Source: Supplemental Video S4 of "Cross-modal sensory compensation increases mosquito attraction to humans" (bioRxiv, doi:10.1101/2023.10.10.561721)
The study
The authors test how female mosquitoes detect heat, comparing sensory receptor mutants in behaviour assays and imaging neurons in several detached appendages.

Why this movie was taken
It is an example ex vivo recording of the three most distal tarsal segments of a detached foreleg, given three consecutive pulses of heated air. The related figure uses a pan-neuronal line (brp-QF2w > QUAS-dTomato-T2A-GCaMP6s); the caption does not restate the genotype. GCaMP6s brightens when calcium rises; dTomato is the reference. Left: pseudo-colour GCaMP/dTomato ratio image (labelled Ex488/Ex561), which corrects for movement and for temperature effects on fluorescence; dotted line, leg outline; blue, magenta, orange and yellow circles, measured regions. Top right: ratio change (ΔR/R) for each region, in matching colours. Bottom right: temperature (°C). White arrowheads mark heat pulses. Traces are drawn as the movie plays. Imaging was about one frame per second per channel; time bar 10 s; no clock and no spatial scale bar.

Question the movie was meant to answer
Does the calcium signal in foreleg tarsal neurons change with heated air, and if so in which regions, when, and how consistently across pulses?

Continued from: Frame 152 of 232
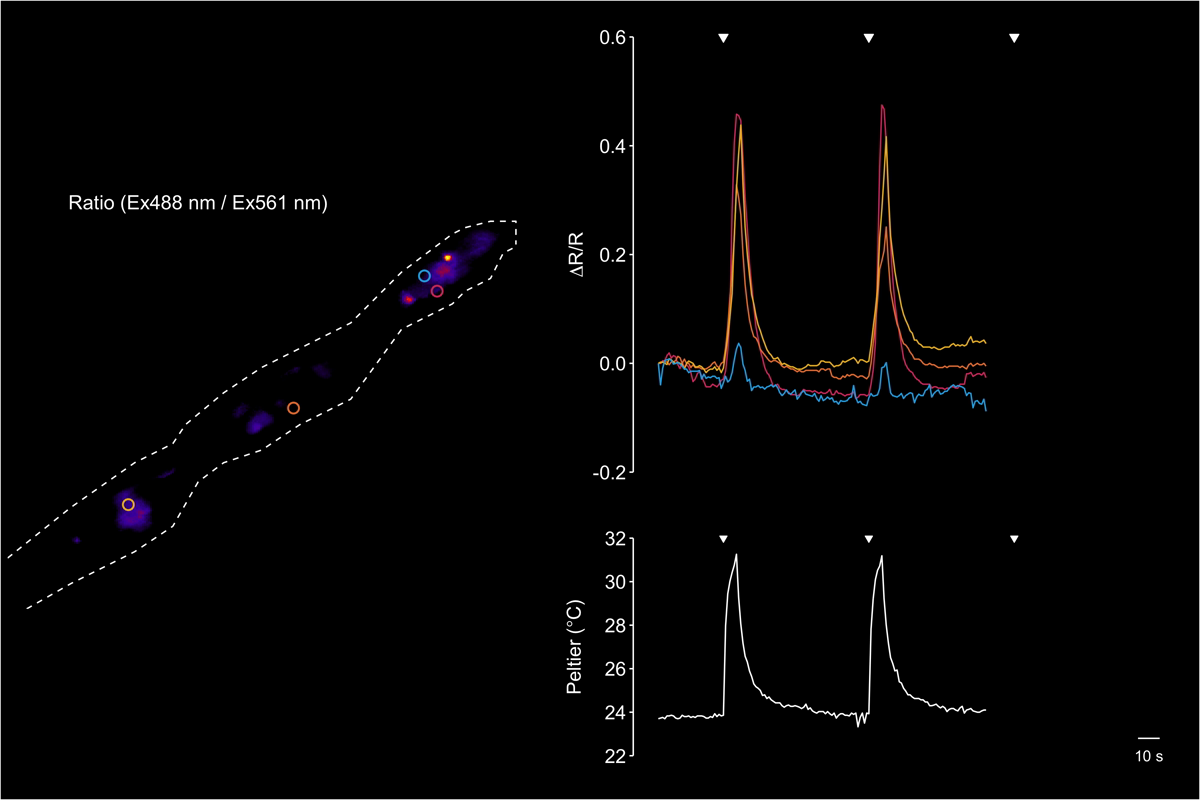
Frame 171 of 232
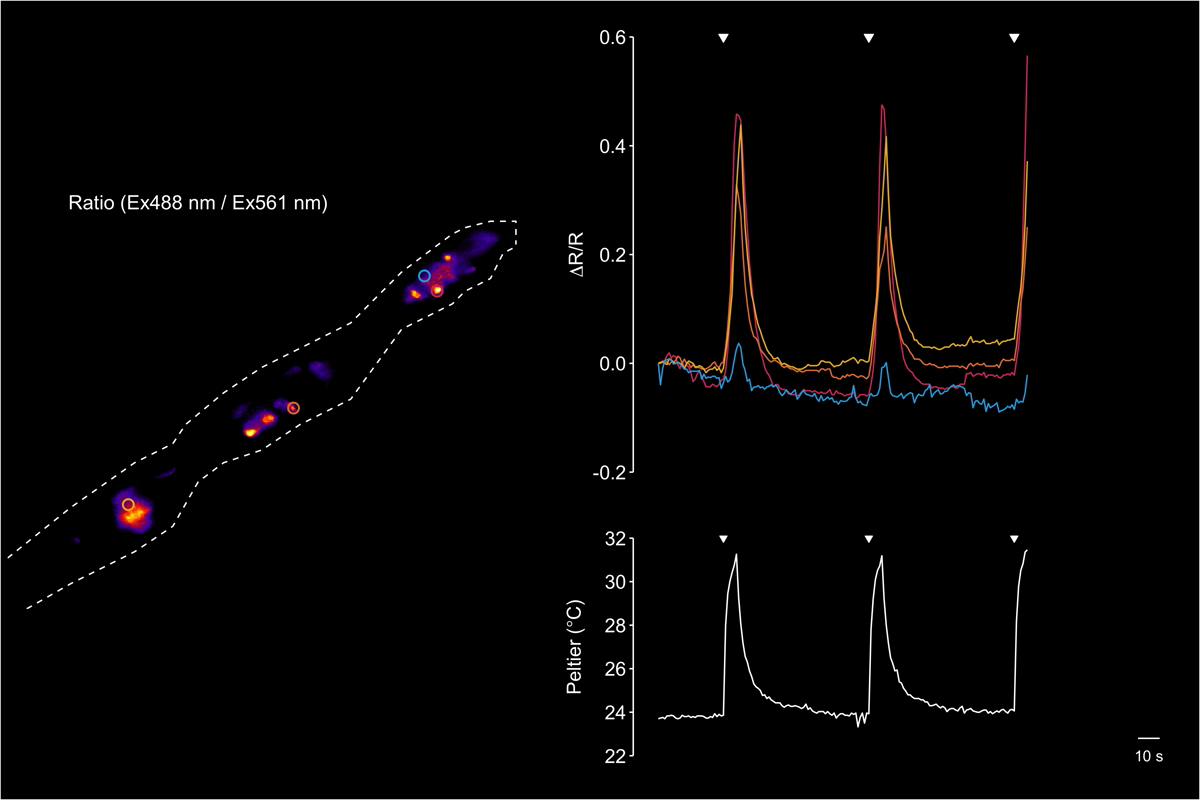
The third heat pulse recruits most of the heat-responsive tarsal neurons again, so their response is repeatable and the strongest does not desensitise. With the sensor near 31.4 °C, the strong distal region stands at 0.56, a rise of about 0.58 against 0.50 and 0.53 before. The middle and proximal regions are up by about 0.25 and 0.33, with no downturn yet. The weak distal one again rises only about 0.06 as responsive tissue brightens right up to its border, which favours light from neighbours. In the middle segment the measured spot is dimmer than in earlier pulses while its two neighbours toward the base are vivid, so response sizes shift cell by cell.

The rise has two phases. By 30.5 °C the three strong regions had each gained only about 0.1; then the distal one gained nearly 0.5 within about 3 s, although the sensor warmed by only 1 °C. A lagging leg temperature, a heat threshold or recruitment of voltage-gated calcium channels could explain this.

The spontaneously active cell at the base of the distal segment was already fading, but loses most of its remaining brightness within about 3 s of heat onset; the bright spot beside it, slightly nearer the tip, is its heat-responsive neighbour. The resting-bright distal spot dims at the same time. Warming may inhibit these cells, as it does cooling-activated neurons elsewhere, or it may lower the ratio optically.

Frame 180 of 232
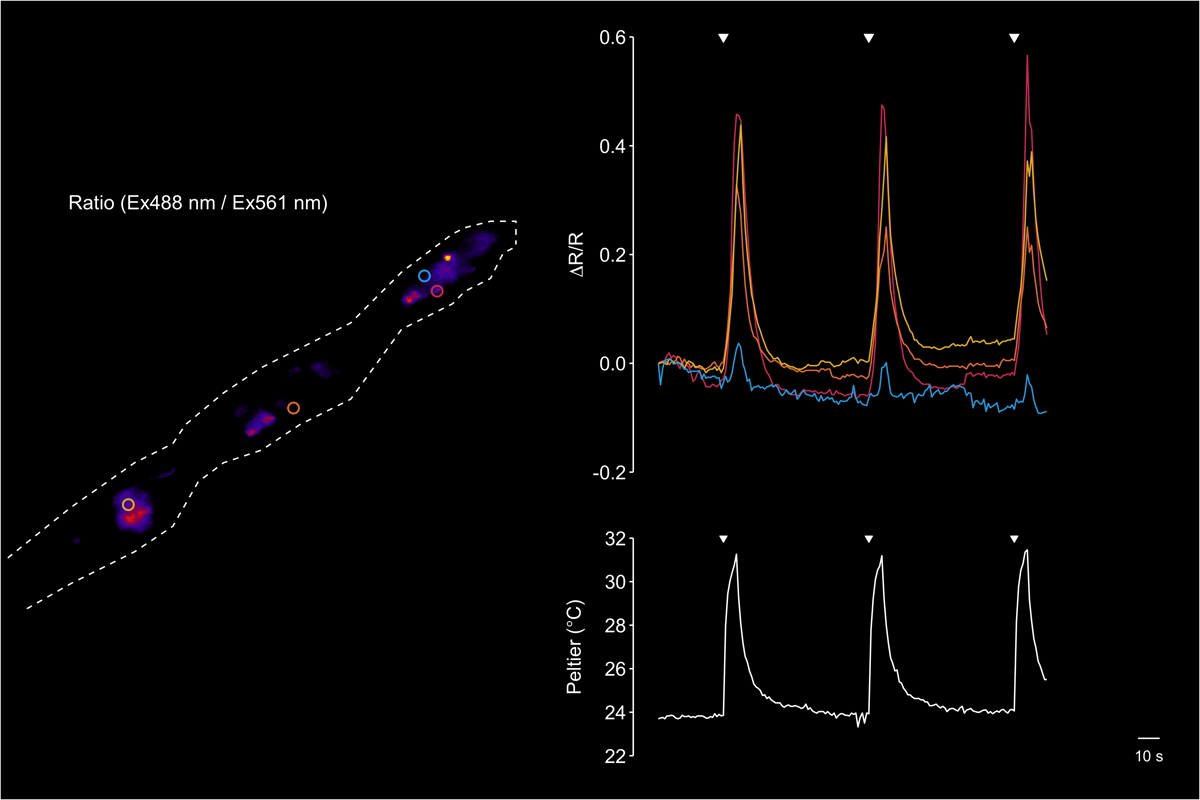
As the third heat pulse ends, the heat-responsive neurons clear calcium again, so all three pulses have evoked a reversible rise. While the sensor falls from 31.4 to 25.5 °C, the strong distal region turns down at once, from 0.56 to about 0.05. The proximal region instead edges up to 0.39 as cooling begins, then falls to 0.15, trailing for the third time. Probably the heat-gated channels close before pumps finish removing the calcium. The weak distal region is back near −0.09.

Response sizes now diverge. From their pre-pulse levels, the strong distal region rose by about 0.50, 0.53 and 0.58, but the proximal one by 0.44, 0.41 and 0.35, and the middle one peaked at 0.25 again, below its first 0.33. Partial desensitisation of some cells or shifting heat delivery could explain this; general fatigue could not. The spot along the distal segment's edge again peaks about 2 s after the strong distal region and fades within seconds, a late response that has now repeated three times.

The spontaneously active cell at the base of the distal segment, dim during heating, lights up again abruptly while its heat-responsive neighbour is fading. A rebound from inhibition by heat, or excitation by cooling, is possible, but nothing like it followed the first two pulses, so chance firing remains likely. The resting-bright distal spot partly recovers from its dip as the leg cools.

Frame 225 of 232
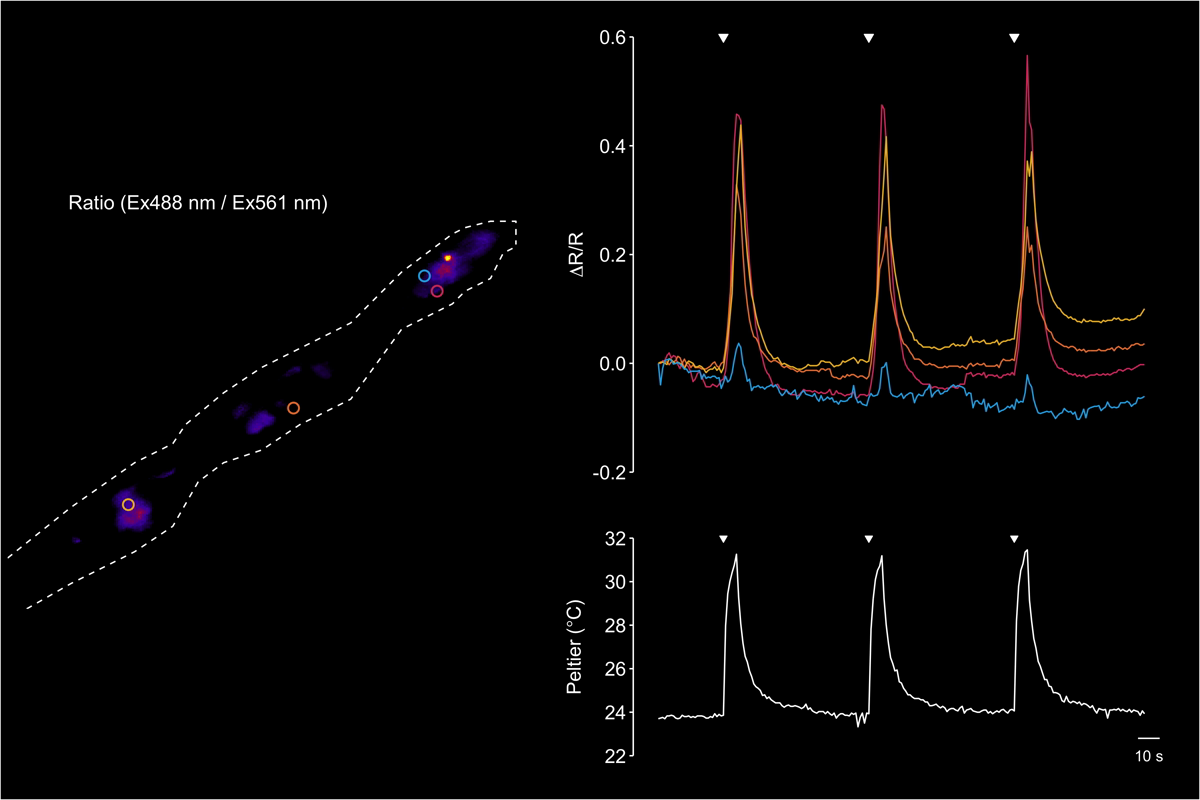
After the third pulse the measured heat-responsive regions again clear most of their calcium and fall quiet as the sensor returns to 24 °C. The cell at the base of the distal segment that lit during cooling fades over about 15 s. In the middle segment, the two row spots nearer the base settle clearly above their level before this pulse, so some cells keep more calcium after each heating. No fourth burst follows, so across the recording large synchronous rises occur only with heat.

Recovery is incomplete in the proximal and middle regions, which level off near 0.08 and 0.03, a further step above their levels after the second pulse. Calcium stores or pumps in the isolated leg may be failing to restore rest fully. Over the last 20 s or so, however, all four regions creep upward at steady temperature, even the weak distal one (about −0.10 to −0.06), and the patch beside the resting-bright distal spot brightens. Leftover calcium should decay rather than climb, so my earlier residual-calcium explanation is incomplete: slow decline of the detached tissue, or dTomato bleaching faster than GCaMP, could also contribute.

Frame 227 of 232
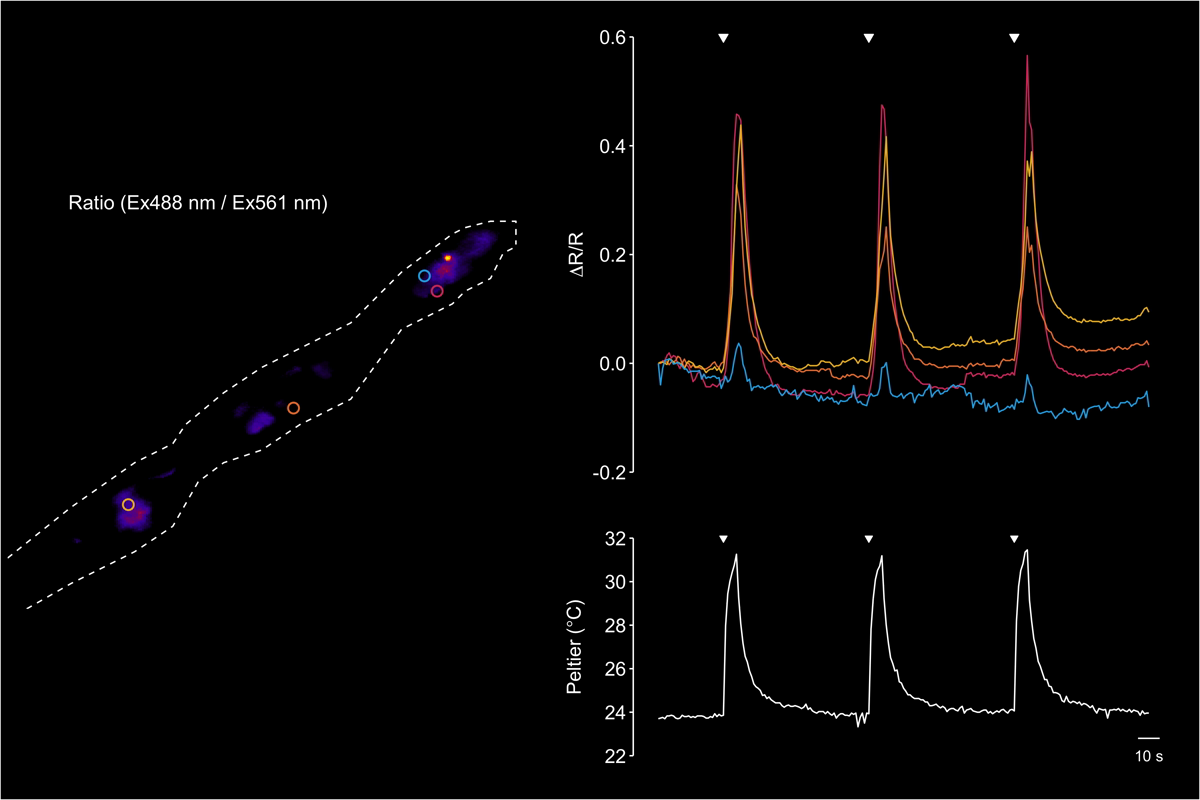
The measured tarsal neurons remain at rest: over these two seconds the sensor holds near 24 °C, no new cell becomes active, and the resting-bright distal spot, the raised middle-segment spots and the proximal cluster stay near their levels. The four regions tick up and then down together by about 0.01–0.03, no more than ordinary flicker. Because regions in three different segments, including the weak responder, move in step without any heating, this jitter probably comes from the measurement rather than from neurons signalling one another.

The weak distal region drops back to about −0.08 in a single sample, so its flicker is about as large as its slow climb, and only the trend over many samples is informative there. The proximal region still sits near 0.09 and the middle one near 0.03, so their raised baselines persist. Whether these reflect calcium, declining tissue or unequal bleaching remains unresolved.

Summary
The detached foreleg tip senses heated air without the brain: a subset of its neurons raises calcium on warming and clears it on cooling. Calcium was quiet or drifting slightly down for about 30 s at 24 °C. Pulses began near 31, 98 and 165 s, each taking the sensor to about 31 °C within 5–6 s. Calcium rose modestly, then steeply, peaking near 37–39, 104–106 and 171–173 s in clusters across all three segments. The strong distal region reached 0.46, 0.48 and 0.56; the middle 0.33, 0.25 and 0.25; and the proximal 0.44, 0.42 and 0.39. The weak distal region rose only about 0.06–0.08. Most calcium in these regions cleared within 10–15 s, but the proximal baseline stepped up to about 0.03, then 0.08, and two middle-segment spots stayed raised. Heat-gated channels probably depolarise these neurons and admit calcium, and pumps then remove it, but the movie identifies no channel or cell class. In other work, some tarsal taste neurons express the heat-activated channel gene TrpA1 [PMC12767863], so polymodal cells are one candidate.

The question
Yes: calcium rises with every heated-air pulse, strongly in one distal, the middle and the proximal region (frames 38, 106 and 171), and falls during cooling (frames 48, 119 and 180). The video's legend treats the second distal region as a non-responding cell; its small, late, repeated rise is probably light from neighbours, though weak sensitivity is not excluded. Timing and the measured regions are consistent; amplitudes, baselines and some individual cells are less so, and one small proximal spot vivid in the first pulse barely reappears. The movie answers this clearly for one leg, with no large synchronous rise between pulses. It only partly shows that temperature itself is the cause: no room-temperature airflow control appears, and the temperature trace is labelled as that of the Peltier, not the leg. It cannot show how typical this leg is. Ratioing plus weak or unresponsive spots argue against a purely optical effect.

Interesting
1. Cells change in opposite directions over repeated pulses. Rises grew about 0.50, 0.53 and 0.58 in the strong distal region but shrank 0.44, 0.41 and 0.35 in the proximal one; and within the middle segment the measured spot weakens while a neighbour toward the base roughly doubles in displayed brightness and keeps a raised baseline. Divergence between neighbours is hard to explain by heat delivery alone, so some cells may sensitise while others desensitise, although a small change of focus is possible. Low to moderate confidence, one leg; test with many pulses, volume imaging and a temperature probe at each segment.

2. The steep calcium rise comes only near 30 °C on the sensor. This could be a heat threshold, voltage-gated amplification or lagging leg temperature. The two phases are fairly certain, the cause is not; test with slow ramps, temperature steps and calcium-channel blockers.

3. A distal-base cell behaves almost opposite to its neighbours: it activates at 24 °C (frame 142), drops sharply as the third pulse begins (frames 166–168) and lights again during cooling (frame 179). The resting-bright distal spot also dips at heat onset, clearly in the second and third pulses. Warm-inhibited, cooling-activated cells are one reading; in fruit-fly larvae, cool cells use IR21a and IR25a [PMC4851551]. Spontaneous firing or injury, with a residual optical effect of warming, is another, especially since this cell was silent around the first two pulses and a resting-bright proximal cell dims almost completely from the first pulse onward. Low confidence; test with cooling steps, unheated recordings, less light, viability dyes and receptor mutants.

